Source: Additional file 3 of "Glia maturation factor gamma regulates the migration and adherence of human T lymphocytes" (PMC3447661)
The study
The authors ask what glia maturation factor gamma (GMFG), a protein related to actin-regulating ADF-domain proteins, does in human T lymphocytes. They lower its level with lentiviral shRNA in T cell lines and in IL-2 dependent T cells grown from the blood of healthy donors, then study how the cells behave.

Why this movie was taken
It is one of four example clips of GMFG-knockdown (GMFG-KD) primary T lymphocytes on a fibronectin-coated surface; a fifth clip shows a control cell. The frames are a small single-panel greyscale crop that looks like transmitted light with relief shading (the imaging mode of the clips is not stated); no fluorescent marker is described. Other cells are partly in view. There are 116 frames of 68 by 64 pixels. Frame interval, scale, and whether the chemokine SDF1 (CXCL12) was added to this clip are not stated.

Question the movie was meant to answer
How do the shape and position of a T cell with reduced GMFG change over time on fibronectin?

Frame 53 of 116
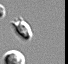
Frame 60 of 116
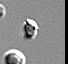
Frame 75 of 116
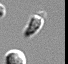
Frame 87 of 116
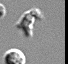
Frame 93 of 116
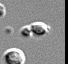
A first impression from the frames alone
The rear keeps returning to one surface spot while the front sweeps across a wide arc. Seen: the rear end lies near the same place at frames 53-56, 63-89 and 99-116, by eye within about a quarter of a rounded-cell diameter, even after the partial slip at frame 94. The front meanwhile points past the upper neighbour (63), turns away from it (76, 89-100), then turns back (107-116). Established: a crawling T cell normally releases its uropod as it advances. Inference: either rear integrin adhesions turn over too slowly, or that patch of surface is unusually sticky. Using the same spot before and after the rounding at frame 60 makes a surface patch worth considering, so the hinge may not belong to the cell or the knockdown.

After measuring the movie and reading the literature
Knockdown T cell swings around a stuck tail
In one filmed T cell with little GMFG, the tail end stays on one small spot for about 60 frames while the front reaches out in new directions; the source paper already reports that such cells fail to let go.

What cannot be tested comes first: no adhesion, fibronectin map, blockade or rescue is available, and there is one control clip. The cause is therefore inferred. An automatic end-tracker also failed to reproduce the hinge over its full length.

What is seen concerns one cell. On gridded enlargements, with drift of about 1 px removed, 59 of 62 hand-picked rear positions from frame 53 to 116 lie within 4 px, a quarter of a rounded cell. The far tip is that close to its own median in only 8% of frames, and the body swings through about 130 degrees around the rear. The picks were not blind. Bend-following automatic ends, which sit on the mask edge, find an end near one point for only 27 frames (61-87); a straight-line version finds 42. The first reader's 'returning' should be 'hardly leaving': the cell covers one pixel in all 116 frames, even when round. That removes re-use of the spot as evidence for a sticky patch. Earlier, another tail end did slide, by about 18 px.

Anchorage of the whole cell recurs in all three other knockdown clips (a pixel covered for 178 of 181, 143 of 181 and 122 of 122 frames), while one control cell reaches 37 of 150 and another 18 of 24 in a short track. A hinge at one end is credible in two of those three. It is not absent from controls: the tail of one control cell lingers for roughly frames 52-80 before leaving. The clips thus suggest a longer hold in knockdown cells, not a new behaviour, and the cells were chosen by the authors.

The paper reports this. Its text on these clips says knockdown cells 'were unable to fully detach from their initial positions', with processes extending and retracting 'from a fixed point', and it concludes 'altered uropod retraction'. Its figures support over-adhesion: shorter net paths, adhesion of primary cells about 1.5-1.6 fold, extra adhesion of CCRF-CEM cells removed by anti-alpha5 or RGD, and beta1 biased to the tail in 80% against 22% of cells. I hold over-adhesion at the rear most likely, about 70%, with weak rear contraction or a sticky patch not excluded. Related rear-release failures follow calpain-2, filamin-A or Mst1 loss.

Only the measurements of one cell are new. Whether an anchored spot outlasts a change of polarity and becomes the next rear is an open but weakly supported thought.

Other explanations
1) Sticky surface patch (about 12%). For: one spot stays covered in 116 of 116 frames. Against: 4 of 4 KD cells anchored, 0 of 2 control cells. Because the cell never left the spot, its re-use is no evidence for a patch. Not excluded: no other cell crosses the spot and fibronectin is not imaged.
2) Weak rear contraction (myosin/RhoA) rather than excess adhesion (about 13% as the main cause; may act together). For: filamin-A-null neutrophils and Mst1-deficient T cells have uropod defects. Against: this cell shortens and rounds repeatedly, and the early tail retracts. Contractility not measured.
3) Ordinary T cell hinge phase, unrelated to the knockdown (about 5% as full account). For: control cell A keeps its tail within roughly 10 px for about frames 52-82 while its front swings (by eye). Against: it then leaves; its longest covered run is 37 of 150 frames.
4) Unstable front alone, jittering about the cell centre: unlikely, as by hand picks the rear steps about ten times less than the tip.
5) Drift or repeated frames: excluded. Author selection of cells is not excluded.

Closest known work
PMC3447661 (source; read in passages): same clip, same reading. Left as new: only the numbers for rear, tip and swing in this one cell.
PMC2994845 (opened by passages): calpain-2 inhibition in T cells on ICAM-1 leaves the trailing edge attached and elongated; differs in integrin (LFA-1), and the cell finally breaks free.
PMC3808352 (opened by passages): filamin-A-null neutrophils polarise but fail to retract the uropod and adhere more to fibronectin; differs in cell type and in long tails rather than a hinge.
PMC4136924 (opened by passages): Mst1-deficient T cells on ICAM-1 with long uropods and difficult uropod detachment.
PMC10431918, PMC9630475 (not opened; search abstracts): neutrophil uropod detachment or retraction defects.

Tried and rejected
1) First control tracks were faulty: two cells merged near frame 62 and track B then followed cell A, so its '27 frames', '109 px' and its 64-frame coverage are withdrawn. Re-segmented without merging: A and B never share an object. Cell B was scored only to frame 58 (24 frames), too short for a fair longest-run comparison.
2) Automatic rear tracking did not reproduce the hand-picked hinge over 53-116; straight-line ends gave 42 frames, bend-following ends 27, so the window depends on method.
3) A control rear was inspected on a grid but not hand-tracked to the same standard; it lingers for about frames 52-80, which weakens any claim that a hinge is specific to knockdown.
4) Lower neighbour rejected as drift mark because it changes shape. A check returned nothing.
5) Not possible here: sticky-patch test, adhesion imaging, integrin blockade during a hinge, GMFG rescue.
6) Further GMFG searches found no closer open paper.

